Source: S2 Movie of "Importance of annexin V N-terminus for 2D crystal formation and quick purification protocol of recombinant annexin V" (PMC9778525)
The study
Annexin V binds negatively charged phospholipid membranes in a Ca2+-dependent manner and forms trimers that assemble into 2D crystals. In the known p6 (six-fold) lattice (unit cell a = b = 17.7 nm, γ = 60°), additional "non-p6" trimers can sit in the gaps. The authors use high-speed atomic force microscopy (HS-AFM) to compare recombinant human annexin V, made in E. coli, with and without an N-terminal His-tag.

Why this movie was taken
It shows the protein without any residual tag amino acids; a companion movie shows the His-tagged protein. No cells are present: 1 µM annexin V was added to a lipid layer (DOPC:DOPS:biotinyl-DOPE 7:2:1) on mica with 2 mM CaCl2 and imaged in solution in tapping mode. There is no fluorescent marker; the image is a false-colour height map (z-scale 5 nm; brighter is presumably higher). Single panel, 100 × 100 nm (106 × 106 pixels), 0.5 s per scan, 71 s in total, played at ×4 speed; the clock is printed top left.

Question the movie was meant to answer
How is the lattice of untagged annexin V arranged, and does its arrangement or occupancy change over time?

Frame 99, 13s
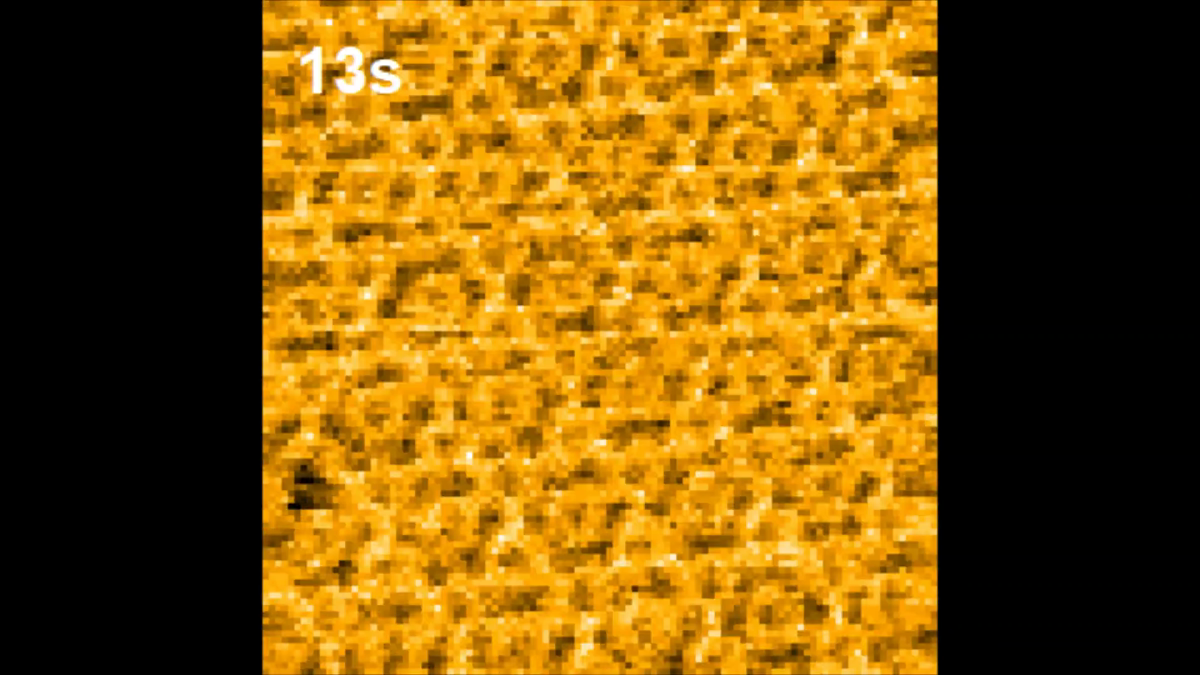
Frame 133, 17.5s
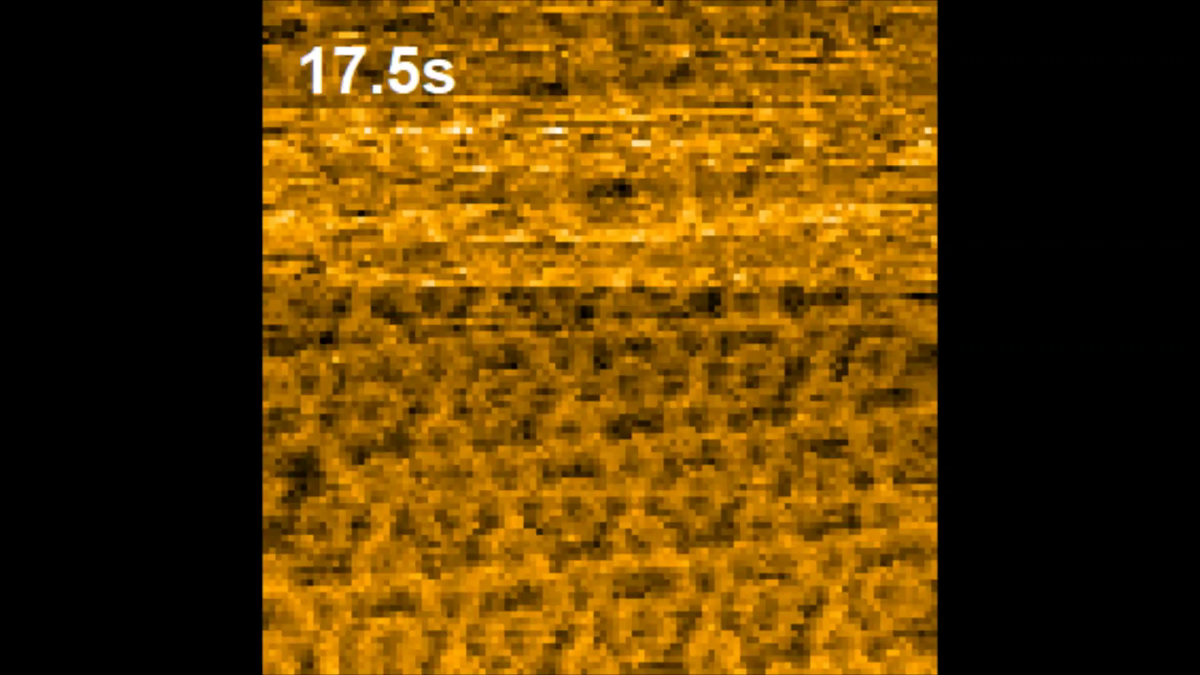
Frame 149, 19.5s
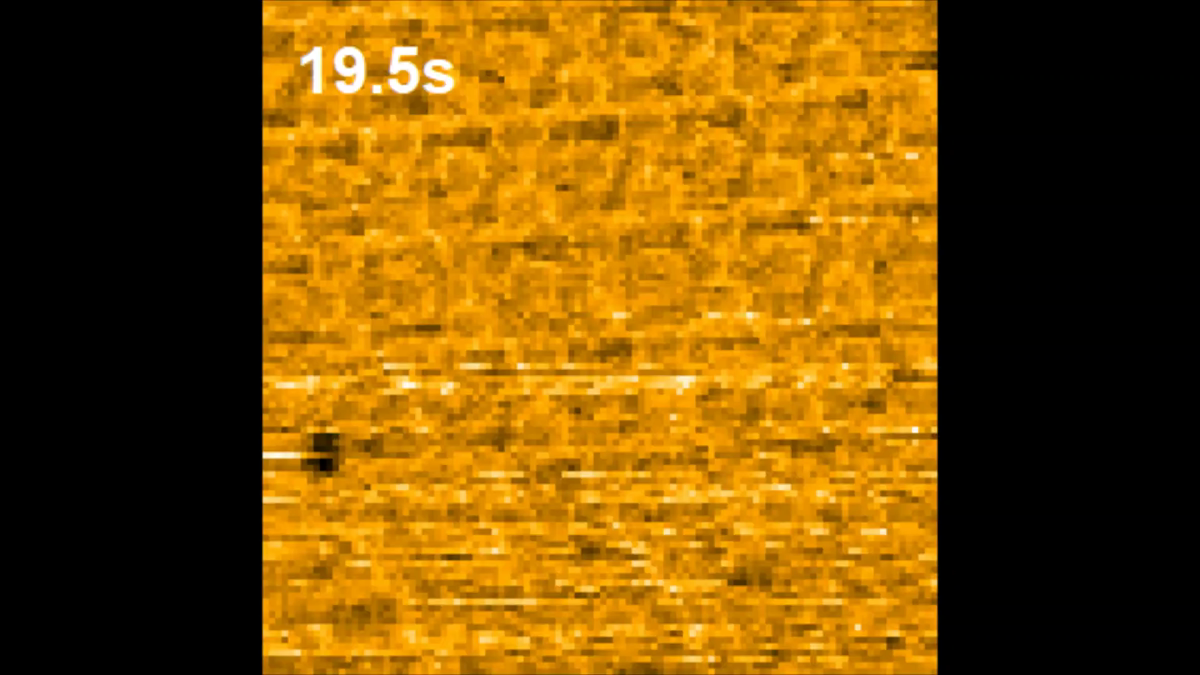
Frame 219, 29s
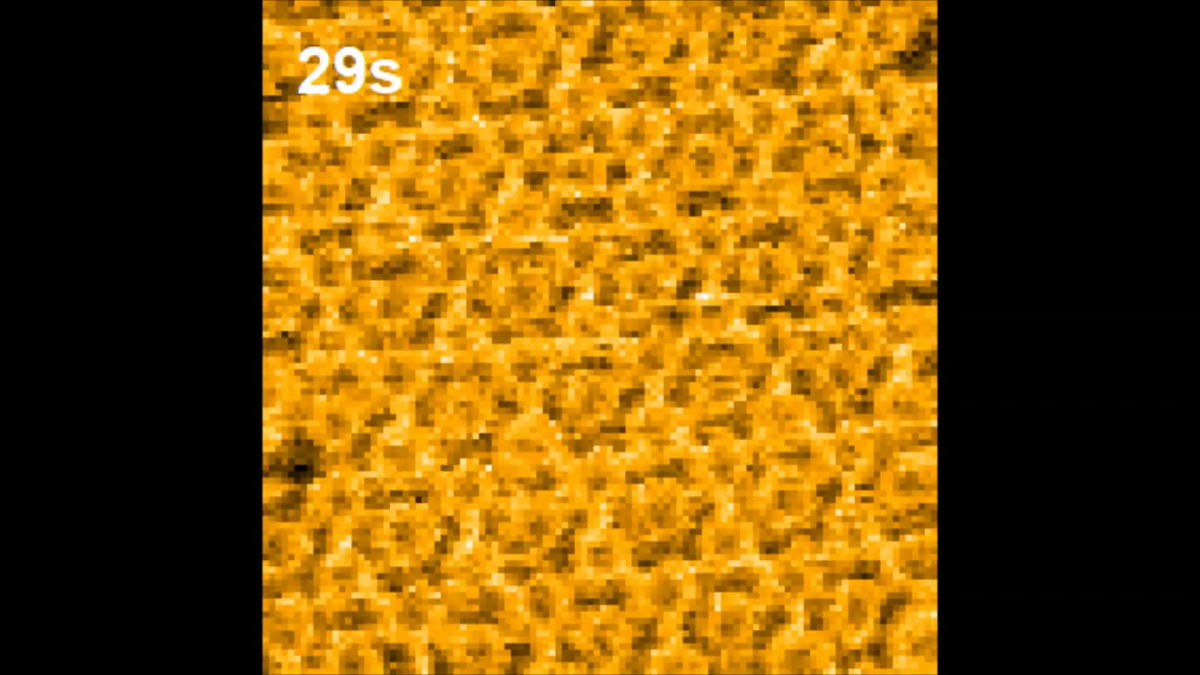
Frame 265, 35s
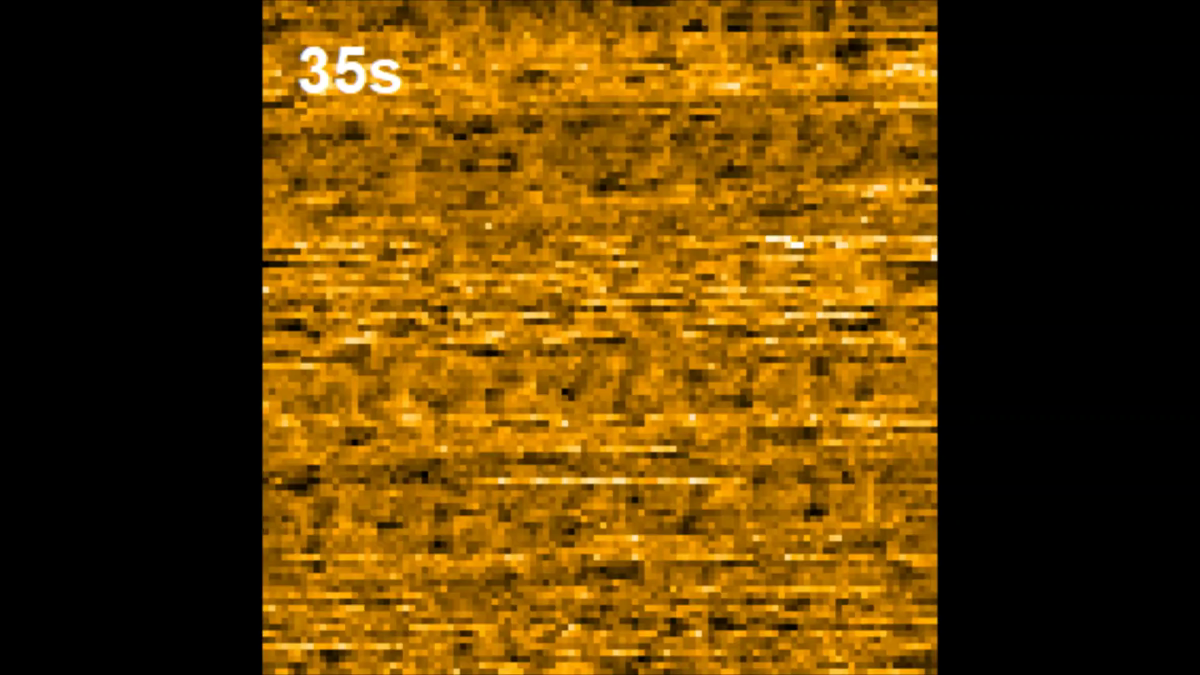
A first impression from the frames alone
A framework vacancy jumps about 6 nm relative to the lattice without being filled. Frames: the pit keeps one position beside a framework trimer until 17.5 s. It is abruptly displaced at 18 s, by about 6 nm relative to the rings according to the notes, and keeps the new place through 28-30 s, when lattice contrast is good again. The two positions are about a third of a turn apart around one framework trimer. Inference: a neighbouring subunit hopped into the hole and opened another, or an incomplete (dimer-like) framework unit turned by one step. Framework trimers are usually treated as the fixed part of p6, so vacancy migration inside the framework would be a separate kind of dynamics from gap-trimer rotation. The main caution is that lattice contrast drops in the same scan, so a tip change may have contributed. Persistence of the new position after contrast returned argues against a purely transient tip effect.

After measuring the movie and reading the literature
A missing protein subunit switches place within its trimer
In a membrane-bound annexin V crystal, a hole about the size of one subunit moved once, within half a second, from one corner of a framework trimer to the next, and similar small holes switched corners in three trimers of the paper's other movie.

Annexin V trimers on a lipid layer form a honeycomb framework (p6) with a looser trimer in each gap. The reader saw a dark pit near the left edge change place at 18 s. What could not be tested comes first: at 0.5 s per scan a monomer hopping and a dimer turning one step look the same, and no force series separates a tip push from thermal motion.

The displacement itself is there, once, for the one framework pit in view for long. After registering all 143 scans to the lattice, the pit held one position for 30 scans, then moved 5.6-7.0 nm between 17.5 and 18.0 s and kept its new position. The old site rose to normal height as the new one fell to pit level, in that single step. Both sites lie around one framework trimer, 122-127° apart, as its three-fold symmetry predicts. I infer that one subunit is missing.

Lattice contrast fell in the same half second, which counts against a spontaneous event. It does not explain the displacement: a tip offset would move the lattice as well, and ten other contrast steps moved the pit by no more than 1.5 nm. The pit also kept its new site after contrast returned. After 32 s the field edge cuts it, and a dark spot at 34 s remains unexplained.

The His-tagged companion movie supports the reading. With edge regions and large holes excluded, small holes switched corner nine times in three trimers, eight of them in two trimers, while lattice fit stayed at 0.91-0.97. Sites rotated by 45-60° gave none or one. The crops show one hole visiting all three corners. The angular test is broad: 15° off still scores seven or eight, and a random-centre control was contaminated by gap vacancies. Separate loss and refilling from solution is less likely, not excluded.

The paper prints both pit positions (Fig 5A, 17.0 and 29.0 s) without comment; its text covers missing and moving gap trimers and an incomplete tagged framework, and Figs 1 and 3 draw complete trimers. The nearest paper opened describes rotating gap trimers and immobile framework trimers. Whole gap-trimer vacancies and edge exchange are known, and vacancy hopping is known in colloids. What remains new is a hole moving inside a framework trimer, counted in one untagged and three tagged trimers. Any effect of the tag is untested.

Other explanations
1. Tip change or double-tip offset (about 5%). For: contrast dropped in the same step. Against: such an offset carries the lattice too, and its phase changed only about 0.04 cell. Ten other contrast steps moved the pit at most 1.5 nm. S1 switches occur at steady fit. Part of the difference between 5.6 and 7.0 nm probably is a tip-shape effect.

2. Field jump or wrong registration (about 3%). A rigid shift leaves lattice coordinates unchanged. Fits at 27-30 s are 0.95-0.99. Registration is less safe at 18-26.5 s (fit 0.65-0.83), so the post-recovery value is the firm one.

3. Gap and framework sites confused (below 3%). Both pit positions lie 2.6-4.7 nm from one three-fold centre and at least 6.5 nm from the six-fold centre.

4. Independent refilling plus loss of a neighbour (about 15-20%). Protein was added at 1 µM. Against: both changes fall in one 0.5 s step after at least 17.5 s at one site. Not excluded.

5. Tip-forced rather than thermal motion (about even odds). This is a cause of the same event. It cannot be excluded in either movie.

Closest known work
- PMC6255864 (opened), nearest: gap trimers flip between orientations 60° apart with 26-35 ms dwell; p6-lattice trimers gave one height state and are called immobile. Same protein and lattice. What is left as new: a framework trimer with a hole that changes corner on a seconds scale.
- PMC13088367 (passages opened): vacancies of whole central gap trimers, and gap-trimer rotation. No framework single-subunit vacancy in the passages read.
- PMC6957514 (passages opened): trimer-sized gain and loss at lattice edges. No interior hop in the passages read.
- PMC9799019 (abstract only): vacancies hopping between sites in 2D colloidal crystals, including back-hops; the same general kind of process outside proteins.
- Recalled only, untested: moving point defects in streptavidin 2D crystals by HS-AFM; checks did not return it.

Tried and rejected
- First S1 count (14 switches) included holes at the field edge or touching large gaps. With edge margin and a size limit it falls to 9 in 3 trimers, which is the number kept.
- Random-centre null in S1 was not clean: one offset gave 11 switches, probably from gap vacancies, and another gave 13 because it nearly equals the true centre. The rotation null is used instead.
- Rotation by ±15° still gives 7-8 switches and ±30° gives 4-5, so the angular test is broad. The S1 averaged cell is brightest about 20° away from the predicted corners, a small mismatch.
- Second pit in the main movie (upper right) as a fiducial across 18 s: not securely in view then; it holds one site at 34-38 s but near the edge.
- Dark spot at 34.0 s: left unexplained.
- Pit depth: not usable, the colour map saturates.

